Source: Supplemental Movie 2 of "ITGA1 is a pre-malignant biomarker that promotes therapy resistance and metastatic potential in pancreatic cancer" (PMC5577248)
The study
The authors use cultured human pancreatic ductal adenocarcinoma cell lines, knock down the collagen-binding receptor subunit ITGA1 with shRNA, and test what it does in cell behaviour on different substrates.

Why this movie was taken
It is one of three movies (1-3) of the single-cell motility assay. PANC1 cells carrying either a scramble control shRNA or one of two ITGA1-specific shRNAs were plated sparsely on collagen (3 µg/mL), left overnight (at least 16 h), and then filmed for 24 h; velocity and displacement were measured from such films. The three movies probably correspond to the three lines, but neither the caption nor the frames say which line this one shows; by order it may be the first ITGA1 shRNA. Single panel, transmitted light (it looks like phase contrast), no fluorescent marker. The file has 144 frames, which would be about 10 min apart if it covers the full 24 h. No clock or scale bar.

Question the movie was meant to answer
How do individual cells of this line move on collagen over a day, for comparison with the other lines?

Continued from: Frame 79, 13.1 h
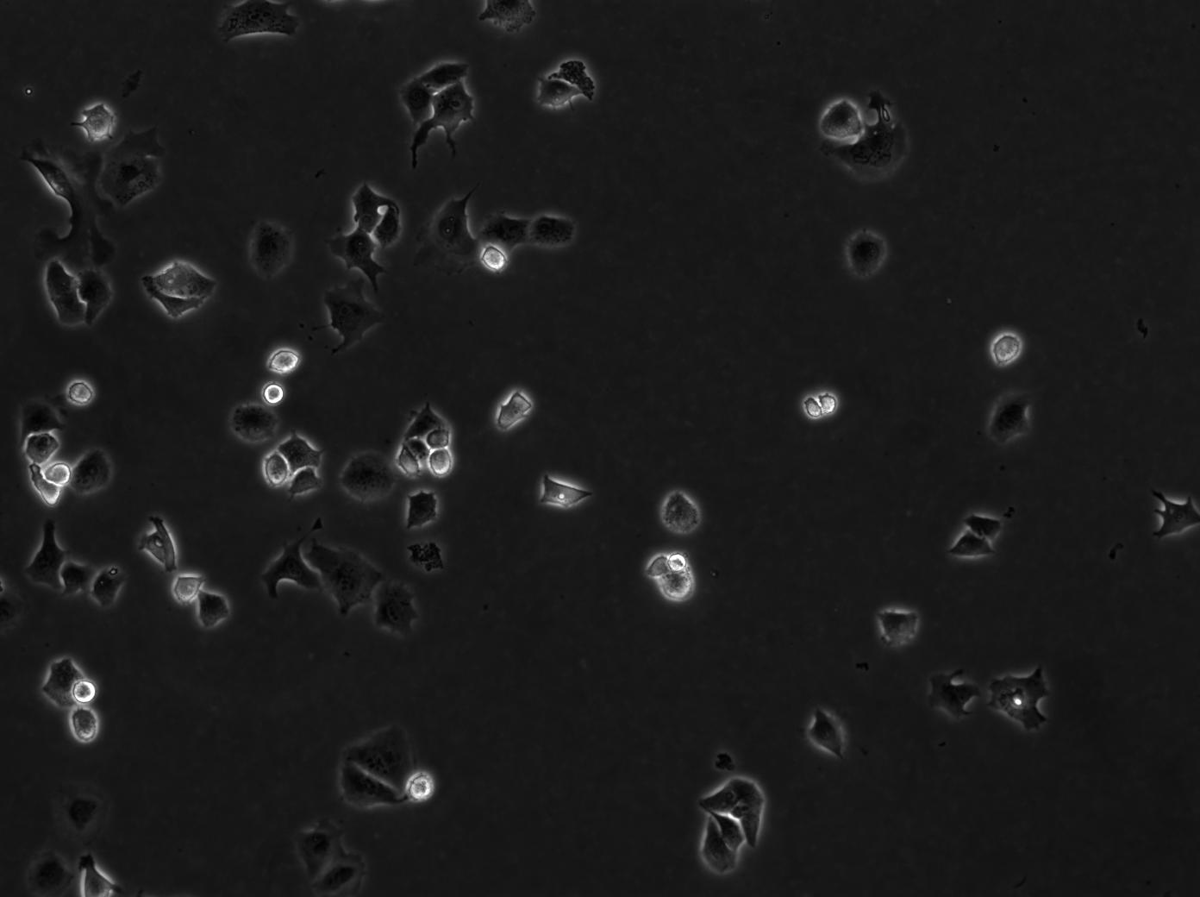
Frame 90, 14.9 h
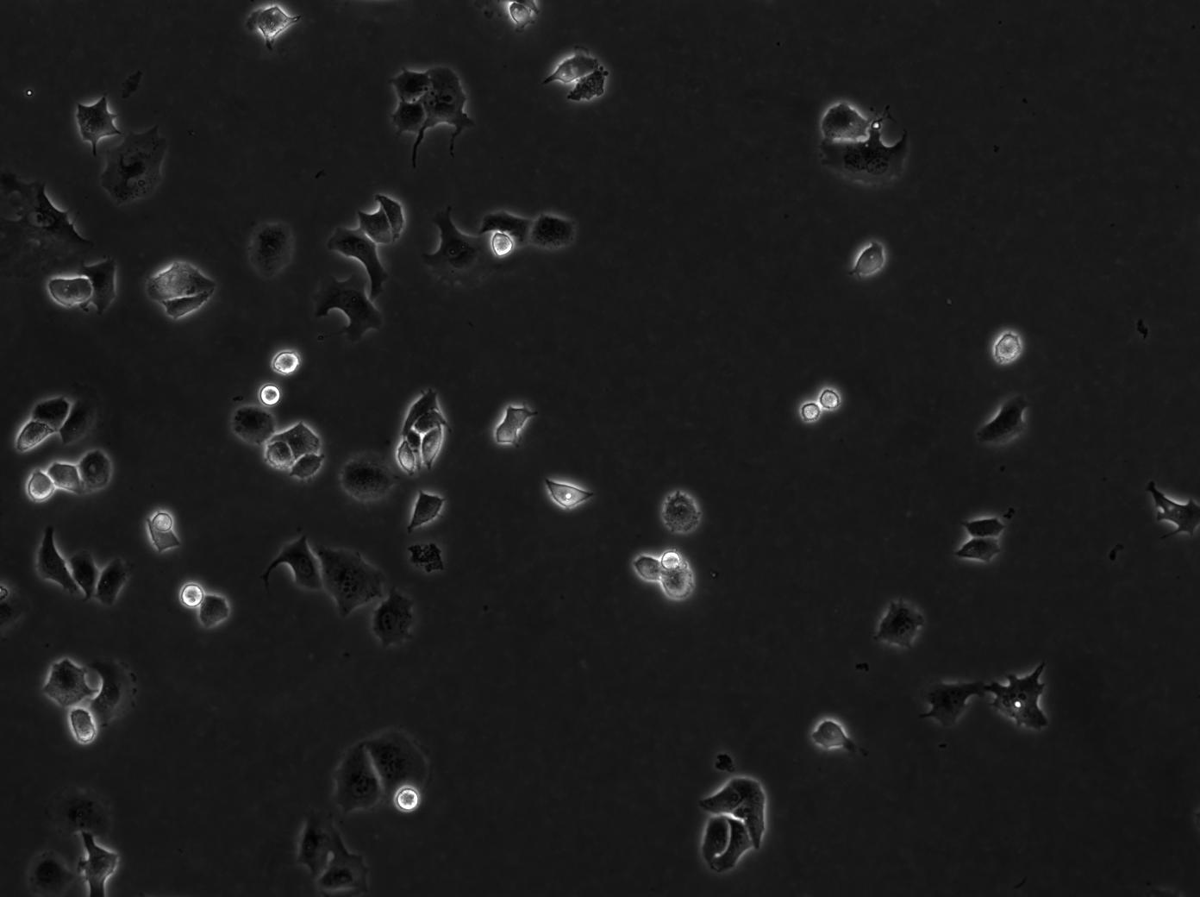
Rapid re-spreading and continued rounding dominate this interval, with little net travel. In the lower-left trio, a cell that is a bright ball at 13.8 h has flattened by 14.1 h, still single, and by 14.9 h it forms a broad, thin sheet. This is the ball whose split failed at 1.0-2.2 h, so it stayed round for nearly 12 h and then spread within about 20 minutes. Its cortex probably relaxed while actin protrusion built new adhesions, so this line can still grip collagen quickly; the large sheet may reflect a doubled genome, but nuclei are unseen.

Recovery after division is uneven. The central-cluster bodies flatten and elongate while staying packed together, which further supports living daughters. One daughter of the left-group sphere spreads while its sister stays round, and the isolated pair right of centre separates slightly but remains spherical. Nearby, the brighter cell of a left-hand pair rounds by 14.1 h and stays round, possibly entering mitosis.

At lower right, the dimmer cell stretches back to its partner, so the gap between them was temporary. A left-hand spindle folds and then shortens by 14.9 h, reshaping with little displacement.

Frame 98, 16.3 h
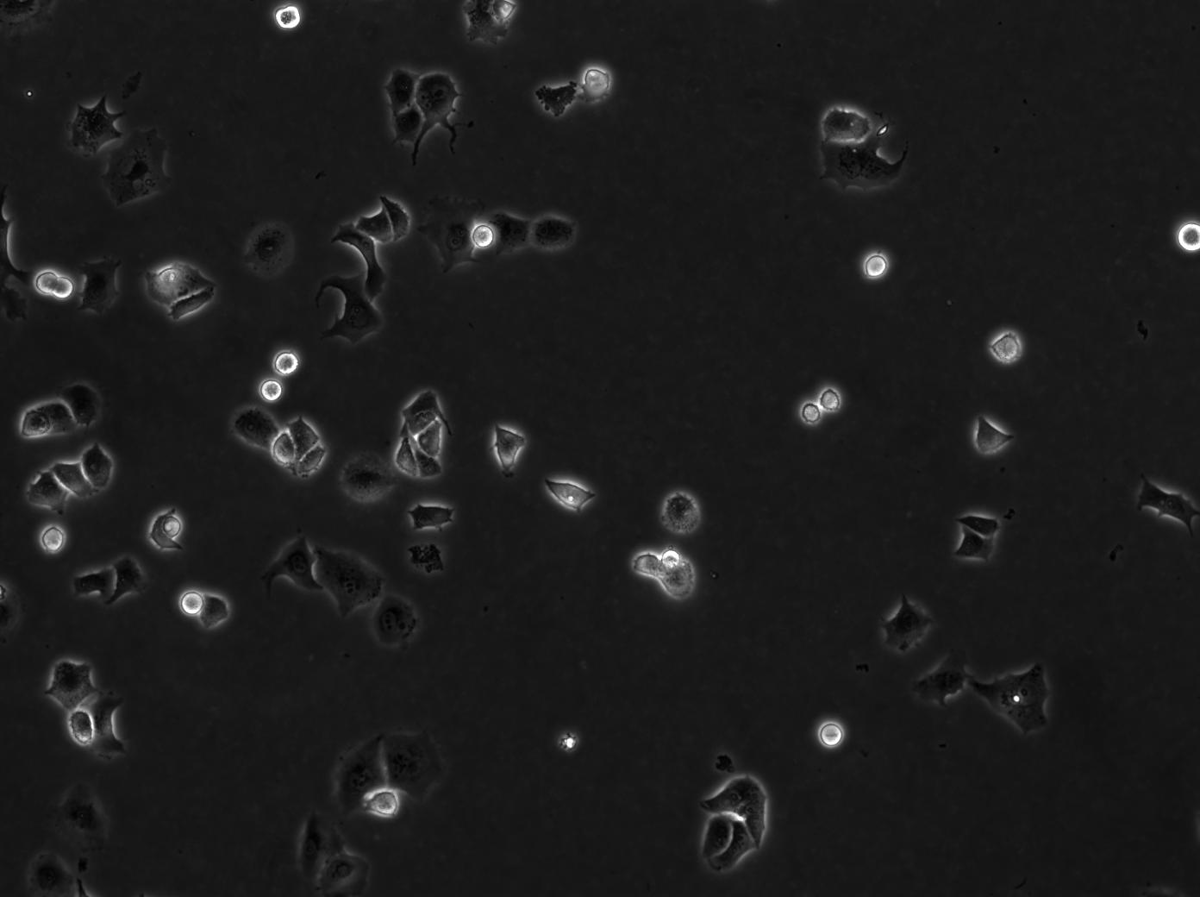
Rounding and loss of spread area now dominate, and much of it is reversible. In the lower-left trio, the newly spread sheet withdraws from its upper neighbour, contracts to a crescent by 15.4 h and then compacts against the lower cell, so its rapid spreading did not build lasting adhesion. Myosin pulling probably outlasted protrusion.

The left-hand spindle parts from its two neighbours, is a teardrop by 15.6 h and a smooth ball by 16.3 h. Its body shifts as the rear releases, but the perfect sphere fits entry into mitosis at least as well as a collapse of polarity. A right-hand cell rounds by 15.4-15.6 h and respreads undivided by 16.1 h, again showing that rounding need not mean mitosis.

Three isolated cells (top, right and lower right) become smooth spheres, and the bright cell in the upper-central chain is one by 15.1 h; all may be entering mitosis. The bright body of the upper left-edge pair is already dumb-bell shaped by 15.4 h and two-lobed by 16.3 h without first forming a single sphere, so it may be two joined or adjacent cells rather than one in cytokinesis. The left group's round sister has now flattened, supporting that earlier division, while the pair right of centre remains spherical.

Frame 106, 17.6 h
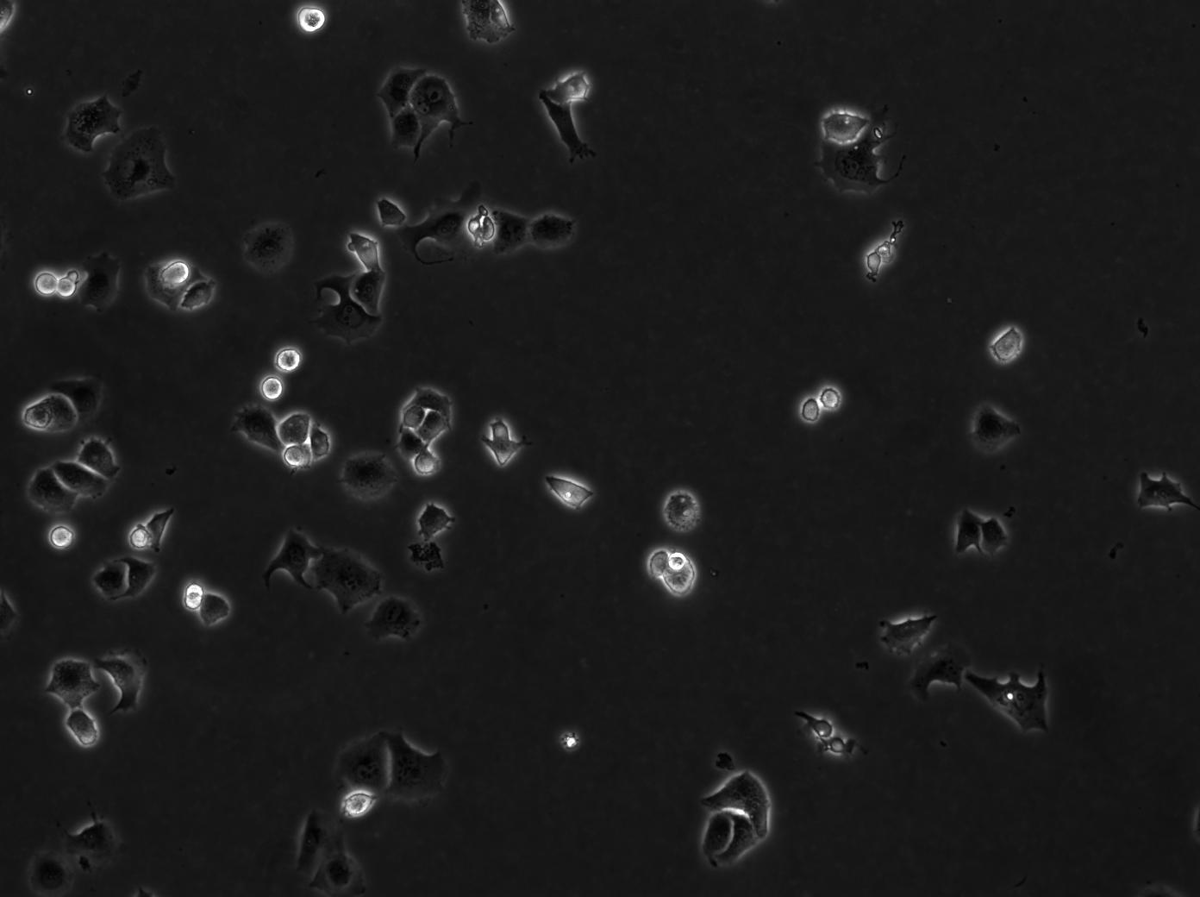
Several of the waiting spheres now try to divide, with mixed success. The lower-right one is two bodies by 16.8-17.1 h and, by 17.5-17.6 h, has thrown out branched, attached processes. The right-hand one stays smooth until 17.1 h, then becomes a lobed, elongated figure with similar tips. Both are probably daughters respreading along retraction fibres left on the collagen, though apoptotic lobing is not yet excluded. The bright cell of the left-hand pair, spherical since 14.1 h, cleaves into two lobes at 17.0 h but is one rounded body again by 17.5 h. The sphere in the upper-central chain elongates at 17.3 h, is two-lobed at 17.5 h and then blebs violently. The left-edge dumb-bell has become two full-sized round bodies, and the top sphere stays round.

Migration remains mostly about a cell length. The sheet-forming cell of the lower-left trio, after compacting against its lower neighbour, spreads outward, releases it and joins the upper one, so that collapse was reversible. In the small upper pair, the dark cell extends into a spindle away from its rounded partner without letting go, so contact probably holds its rear. An isolated central cell instead elongates by 16.8 h and shortens again by 17.6 h, gaining little ground.

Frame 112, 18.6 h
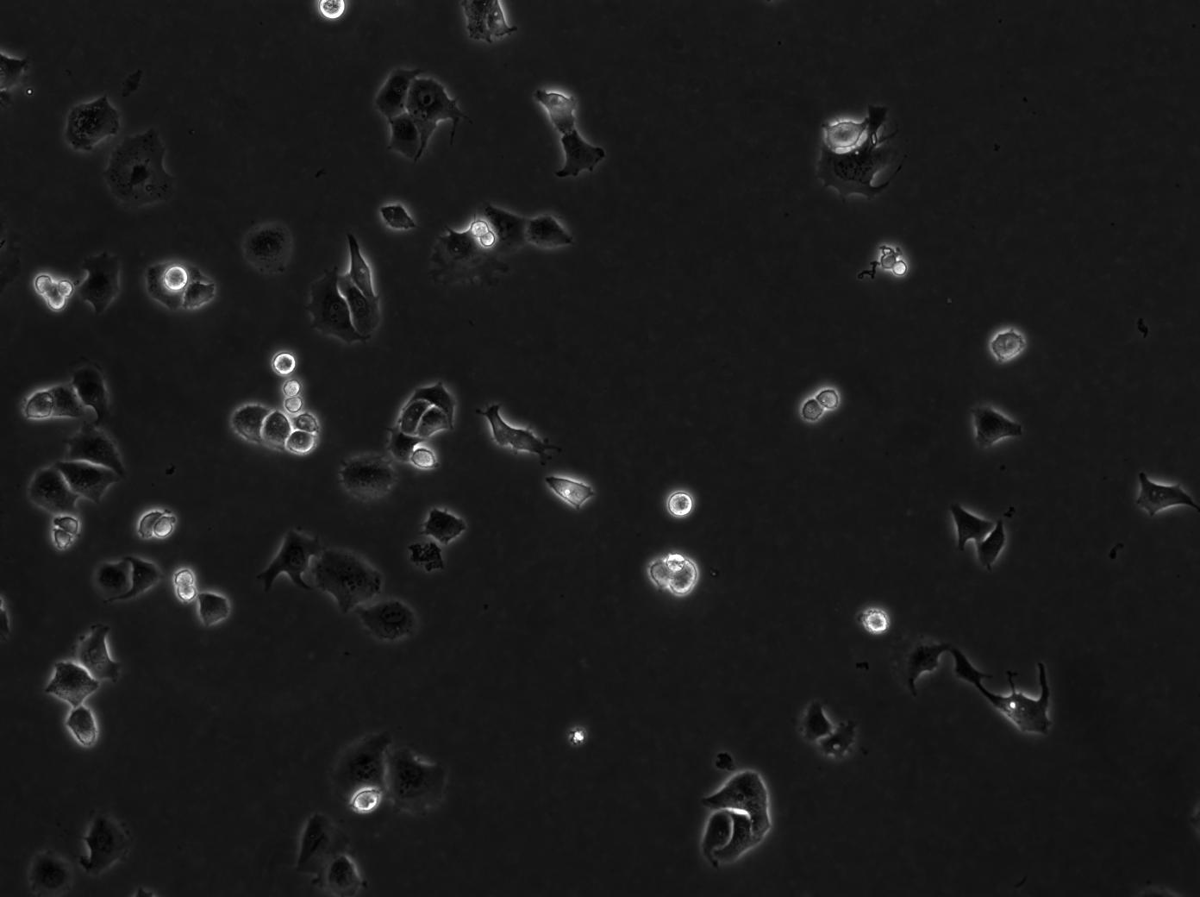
Many cells reach cytokinesis almost together, while travel stays local. On the left, the isolated sphere is two bodies by 18.0 h, and the lower of two neighbouring spheres elongates at 18.1 h and is two by 18.3 h. The isolated sphere's daughters are already becoming irregular, probably starting to respread. The bright cell beside a dark partner cleaves again and shows two lobes from 18.0 h. In the upper-central chain the blebbing settles by 18.1 h into two bodies. The lower-right daughters have flattened into dark cells, confirming viability. The right-hand lobed figure draws together, leaving branched remnants, then shows two round bodies by 18.3 h, which favours daughters over apoptosis.

At the left edge, one of the two round bodies erupts into blebs at 17.8-18.0 h and three lobes result, perhaps an abnormal division.

New rounding is fast: a spread cell at lower right balls up by 17.8 h and the granular central cell by 18.0 h, causes unresolved. The three-pointed cell near the centre stretches into a spindle, while the small upper pair's dark cell shortens still attached, its escape incomplete. The top sphere drifts without spreading, suggesting weak adhesion.

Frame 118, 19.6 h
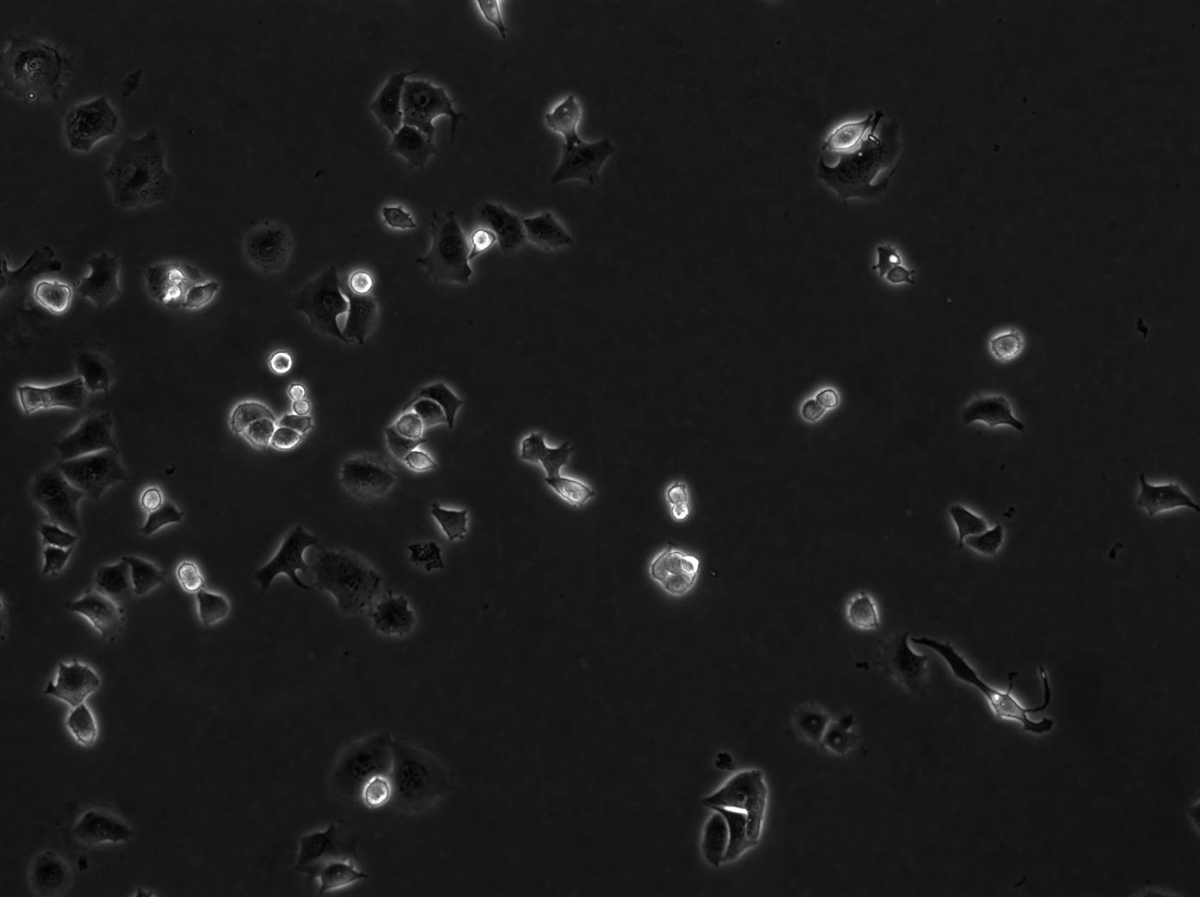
Several divisions now undo themselves while others finish. The two bodies in the upper-central chain are a single outline by 19.0 h, the cleaved bright cell beside the dark left-hand partner is one by 19.3-19.6 h, and the left-edge three-lobed figure fuses to one outline by 19.5 h. All three probably regressed their furrows, which would leave cells with more than one nucleus; overlapping daughters are a less likely alternative, and nuclei are unseen.

The isolated sphere above the bright central cluster becomes two by 19.0 h, and the pair then swivels, so the new daughters probably hold the collagen weakly. The sphere on the upper left-hand pair elongates at 19.1 h, is two by 19.3 h and turns lobed, consistent with cytokinesis and exit blebbing. Daughters recover unevenly: one of the left-hand isolated pair flattens while its sister stays round, and the right-hand bright bodies spread into two darker cells.

Two cells make real moves. The central spindle stretches toward its lower neighbour, then pulls in its rear by 19.6 h and stays in contact; the top cell of the lower-left trio detaches and crawls to the group above. The upright spindle instead balls up between 18.8 and 19.3 h, cause open, while the lower-right ball starts to loosen, still single.

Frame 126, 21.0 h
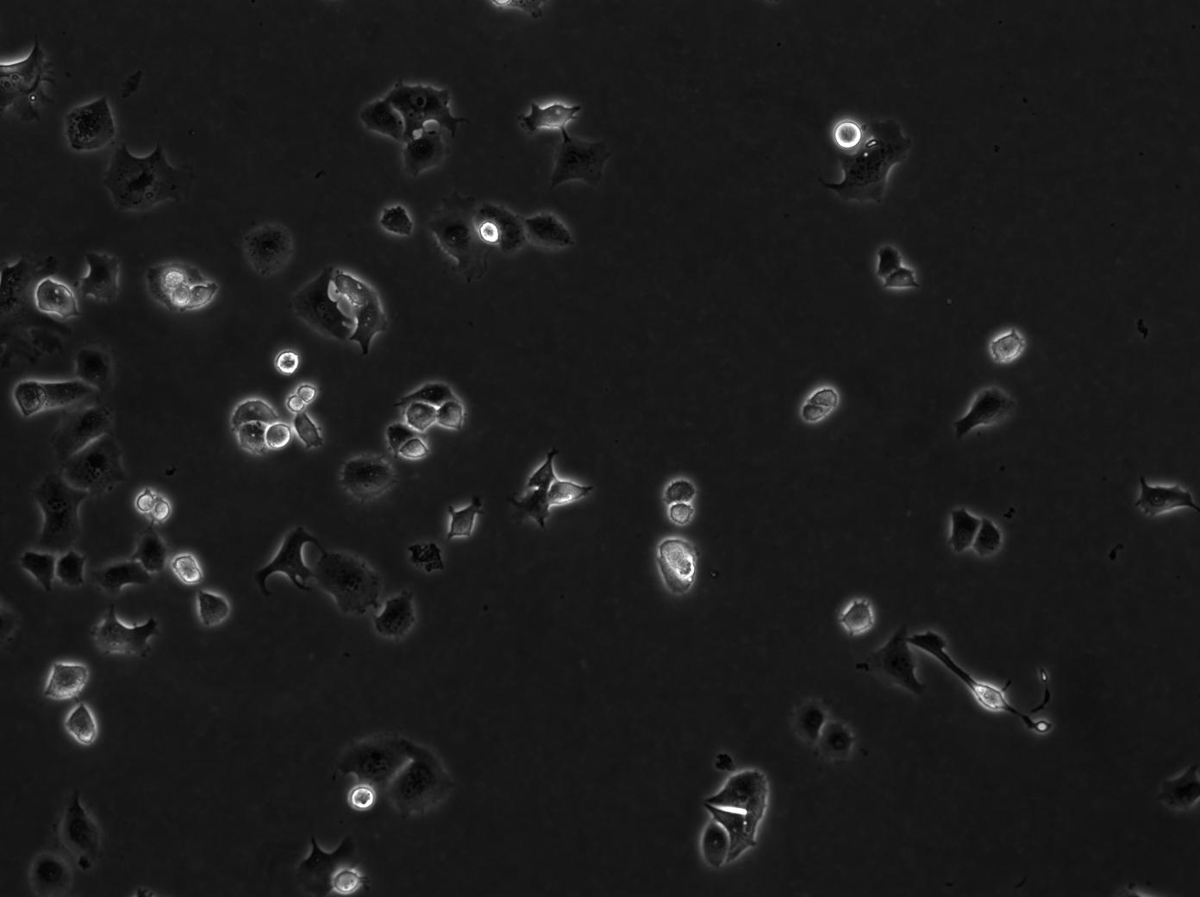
One division runs quickly to completion, while most cells still reshape more than they travel. The sphere perched on the dark upper-left pair divides by 20.1 h, its daughters bleb at 20.3-20.5 h, and they flatten among their neighbours by 20.8 h, so rapid re-adhesion is possible in this line. At upper right, the bright spindle on the broad cell becomes a smooth sphere by 20.3 h and stays so, possibly entering mitosis.

Adhesion elsewhere is less stable. In the left-hand pair, the flattened cell swings beneath its round partner and balls up again by 20.8 h, so its earlier spreading did not last. The cell that joined the group above the lower-left cells lets go, spreads by 20.8 h, then contracts to a crescent. The long lower-right cell thins its branched end to a beaded thread, leaving a fragment behind, probably by pulling against slowly released adhesions.

The left-edge three-lobed figure respreads with one outline, strengthening the regressed-furrow idea, though its nuclei are unresolved.

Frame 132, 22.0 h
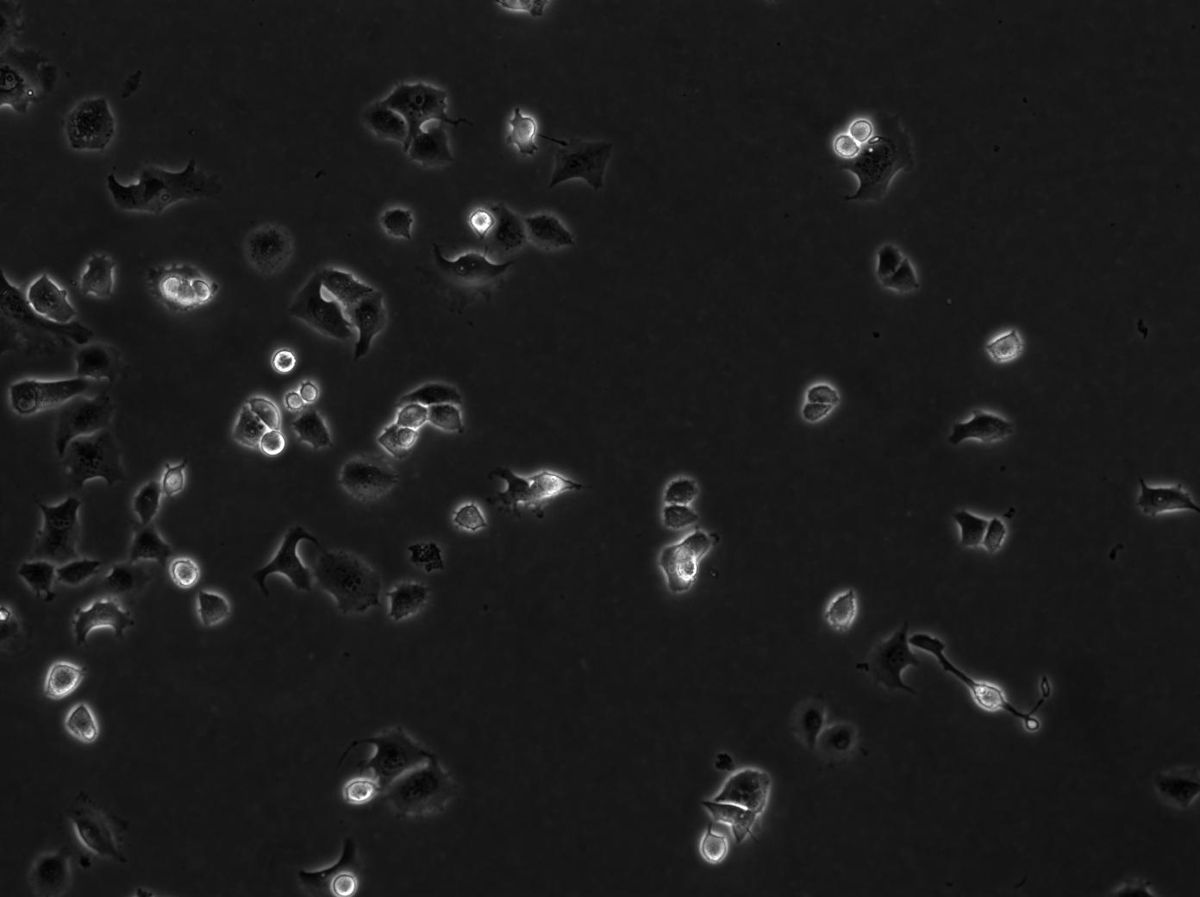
Polarised crawling appears alongside another completed division. The broad cell beneath the bright sphere in the upper-central chain withdraws from its neighbours from about 21.3 h and by 21.8 h is a crescent, with a wide, thin lamella facing away and a concave rear facing the sphere. This probably reflects actin-driven protrusion at the front and myosin contraction along the rear, and it shows that cells here can still polarise strongly on collagen. The upper-left polygon also becomes crescent-shaped, then broadens, with less travel.

The sphere on the upper-right broad cell becomes lobed by 21.5 h and is two bodies by 21.7 h, confirming my suspected mitosis. The compact left-hand pair spreads and moves apart between 21.3 and 22.0 h, so rounding there was not permanent detachment.

Contraction continues elsewhere: the bright cell of the small upper pair shrinks, drawing its contact into a thread, and the central three-cell star compacts lengthwise. The lowest cell of the bottom group balls up, perhaps entering mitosis.

